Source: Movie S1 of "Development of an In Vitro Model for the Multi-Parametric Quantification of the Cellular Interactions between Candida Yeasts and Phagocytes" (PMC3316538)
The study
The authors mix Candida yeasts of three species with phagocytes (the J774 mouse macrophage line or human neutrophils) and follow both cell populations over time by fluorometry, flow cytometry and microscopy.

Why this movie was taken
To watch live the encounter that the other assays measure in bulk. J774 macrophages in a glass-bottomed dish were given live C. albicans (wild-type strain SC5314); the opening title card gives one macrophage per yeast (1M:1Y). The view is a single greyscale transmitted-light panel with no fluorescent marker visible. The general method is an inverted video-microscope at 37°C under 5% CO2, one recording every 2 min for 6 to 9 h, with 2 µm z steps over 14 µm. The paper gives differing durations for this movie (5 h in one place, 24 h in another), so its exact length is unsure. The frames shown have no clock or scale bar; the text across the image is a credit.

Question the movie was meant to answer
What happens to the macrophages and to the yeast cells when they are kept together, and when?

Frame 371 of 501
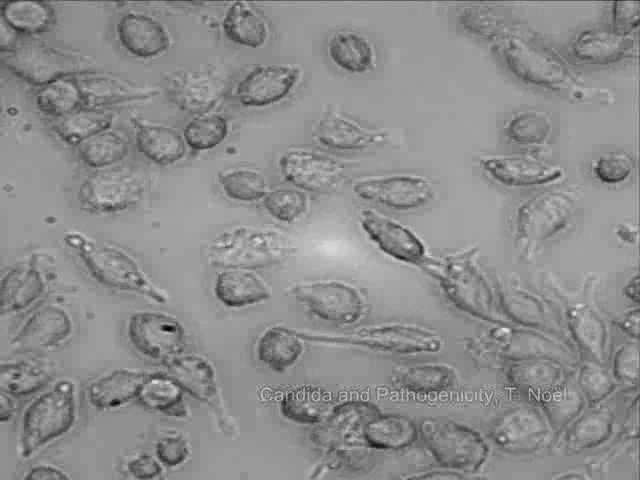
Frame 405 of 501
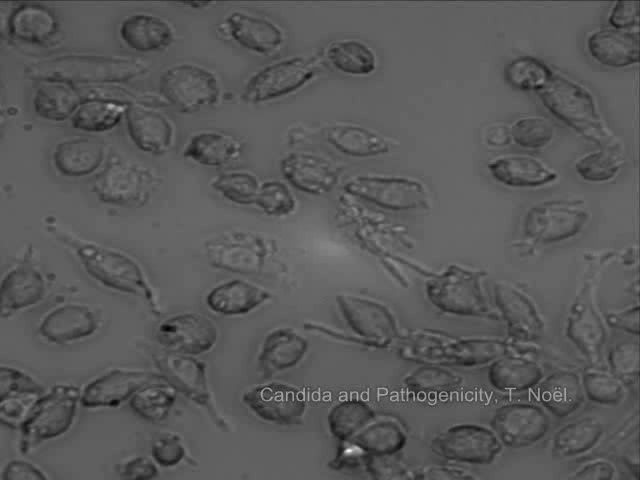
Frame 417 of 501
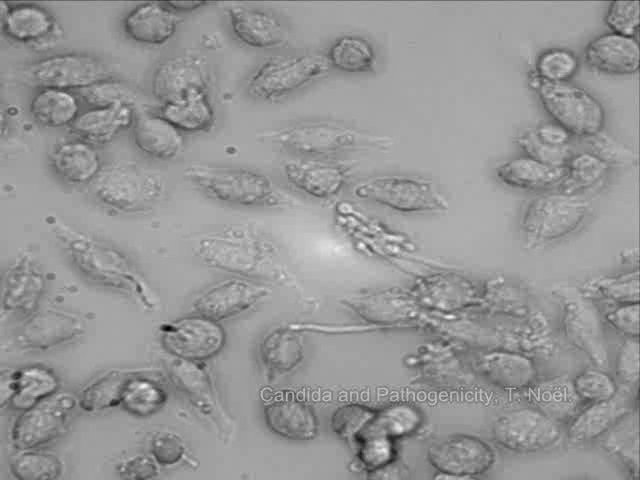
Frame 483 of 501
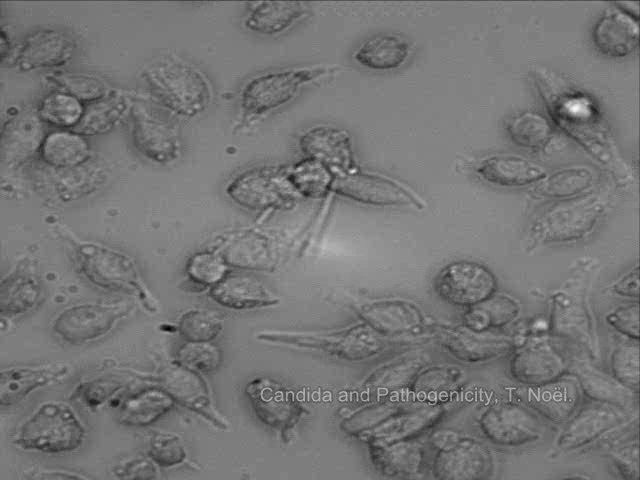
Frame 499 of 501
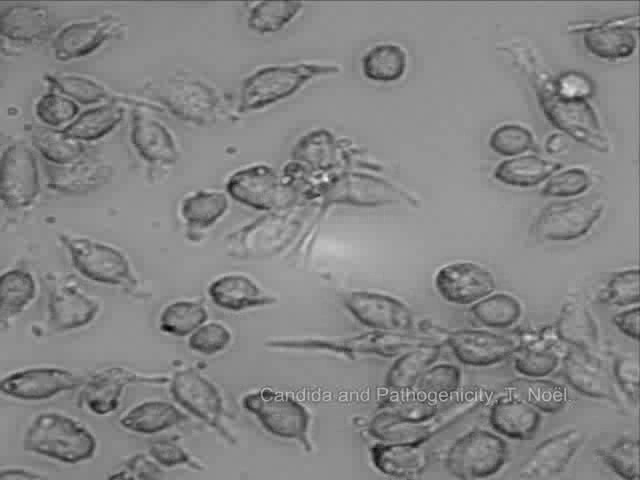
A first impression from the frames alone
The cell that failed cytokinesis stays motile, joins the group at the exposed hyphae, and then has a rod beneath it. Seen: two daughters joined by a strand (371-399) become one elongated cell (413). That cell appears traceable through 427 and 442 to the left flank of the central group at 456-483. A short straight rod projects below it at 456 and is clearer at 483, beside the main filaments. About three filaments are then visible, where two were clear at 399-405. Known: J774.1 divisions often fail with live C. albicans when a hypha spans both daughters (PMC3430961). Inference: the rod may be the hypha that blocked abscission, or one of the two central hyphae splayed sideways. Migration by the probably binucleate product adds an outcome the notes do not follow.

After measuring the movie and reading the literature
Re-fused macrophage barely moves; hyphal cluster reaches it
One macrophage that failed to finish dividing and became one cell again moved only slightly, while a nearby cluster holding Candida filaments shifted several times further and met it, and a short filament, probably from that cluster, appeared at the meeting point.

The decisive tests cannot be run: the file has no z-stack to trace the rod's hidden end, and no nuclear or fungal dye. All that follows is one cell, 1 of 1 event followed.

When mouse macrophages swallow Candida albicans, the fungus grows filaments that may pierce the host or stop it dividing. The first reader proposed that a macrophage that failed to divide stayed motile, joined a group around exposed filaments, and then had a rod beneath it that might be the filament that had blocked division.

The failed division holds up. The daughters stay tied by a strand, share a broad neck at frame 405, and form one outline from 409 to 450. Their areas at 403 sum to that of the product, but outline areas vary too much to weigh heavily. Furrow to fusion takes about 20 recordings, about 40 minutes at the stated interval. Lewis and colleagues reported 35.9% of such divisions failing, with fusion after 44.6 minutes on average.

The migration is not supported as stated. The cell's net movement to frames 449-450 is 4 to 13 px depending on the method, about the same as the one neighbour measured, with no stage drift. The filament cluster moved 45 to 74 px, after first drifting away. So the filaments mostly came to the cell. Two cautions apply: the cell is polarised and did move a little toward the group, and another macrophage of the later group was already beside it at 405.

The rod is real. A rod filter under the cell rises from 3-12 grey levels before 452 to 19-24 at 454-458 and again at 482-486, and its width matches the neighbouring filament. It is first seen at 452-454, in the notch between the cell and the collapsed body. It is not the cell's tail, which is visible beside it with opposite contrast. Two long lines remain on the right at 478-486, so it is probably a third filament. The central mass held several shorter rod-like pieces, and Figures 3 and 6 show single macrophages with several filaments. I favour the cluster as its source, at 0.6. A filament hidden inside the re-fused cell is not excluded, and faint linear features at 343-355 and 399-405 allow it.

The source paper does not describe this event; Figure S6 could not be seen. The other two movies showed no hyphae in the frames viewed; one division in the C. glabrata movie ended in two cells. What remains is one case of a published phenomenon, followed by a contact whose cause is untested.

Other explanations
1. The rod is the hypha that blocked abscission (0.18). For: at 482-486 it emerges beneath that cell; a dark bar beside the daughters at 343-355 and a line inside the left daughter at 399-405 could be a filament. Against: no rod outside the cell in 405-450, and it appears when the filament cluster arrives. A filament wholly inside the cell would have escaped the filter, so this is not excluded.
2. One of the two long central filaments splayed sideways (0.10). For: one clear right-hand line at 450 and 458-474. Against: two right-hand lines plus the left rod at 478-486.
3. A separate hypha, or one from the pale flat cell below or the upper macrophage (0.09). Not excluded.
4. The cell's rear tail swung round (0.03). Against: tail and rod both visible at 454 with opposite contrast, -50 and +37 grey levels.
5. Separately, two overlapping cells that never fused (0.08). Against: narrow neck, broad neck, one outline in all recordings from 409 to 450. Membranes are not labelled.
6. Separately, the cell migrated to the group, as the reader says (0.15). For: it has a front and a tail, and net movement of up to 13 px is toward the group and equals its neighbour's. Against: cluster displacement is three or more times larger.

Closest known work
PMC3430961 (passages opened), nearest: J774.1 with live C. albicans, 35.9% of 147 mitoses fail, daughters fuse back on average 44.6 min after cytokinesis starts, hyphae span both daughters in all failures, multinuclear cells form, phagocytosis can continue during the attempt. Same: failure and re-fusion, here at about 40 min. Different: in the passages read it does not follow a re-fused cell afterwards; here no spanning hypha is established. Left as new: at most one cell's later contact with a neighbour's filaments.
PMC5550964 (passages opened): models mitosis against phagocytosis, citing that failure.
PMC3305454 (passages opened): yeasts detaching and being taken up by neighbouring macrophages.
PMC8053999, PMC5897098, PMC2535564 (search openings only): hyphal folding; partial engulfment of hyphae; cargo sorting at division.

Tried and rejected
Automatic segmentation jumped between cells (only its drift check is used). Bright-vesicle tracking hopped between spots. Left and right rod angles gave r = 0.53 over nine recordings, but the 454 right-hand value was caught on the left rod and three left values sit at the filter limit, so it does not decide origin. My earlier statement that the re-fused cell stays put is narrowed, because the chained track gave 13 px, the same as its neighbour. My earlier statement that contact begins at 452-454 is narrowed to the filaments and collapsed body. The mother at 100-325 shows a bright-spotted granule from about 305 but no clear yeast or hypha; this does not support a spanning hypha, nor exclude one.

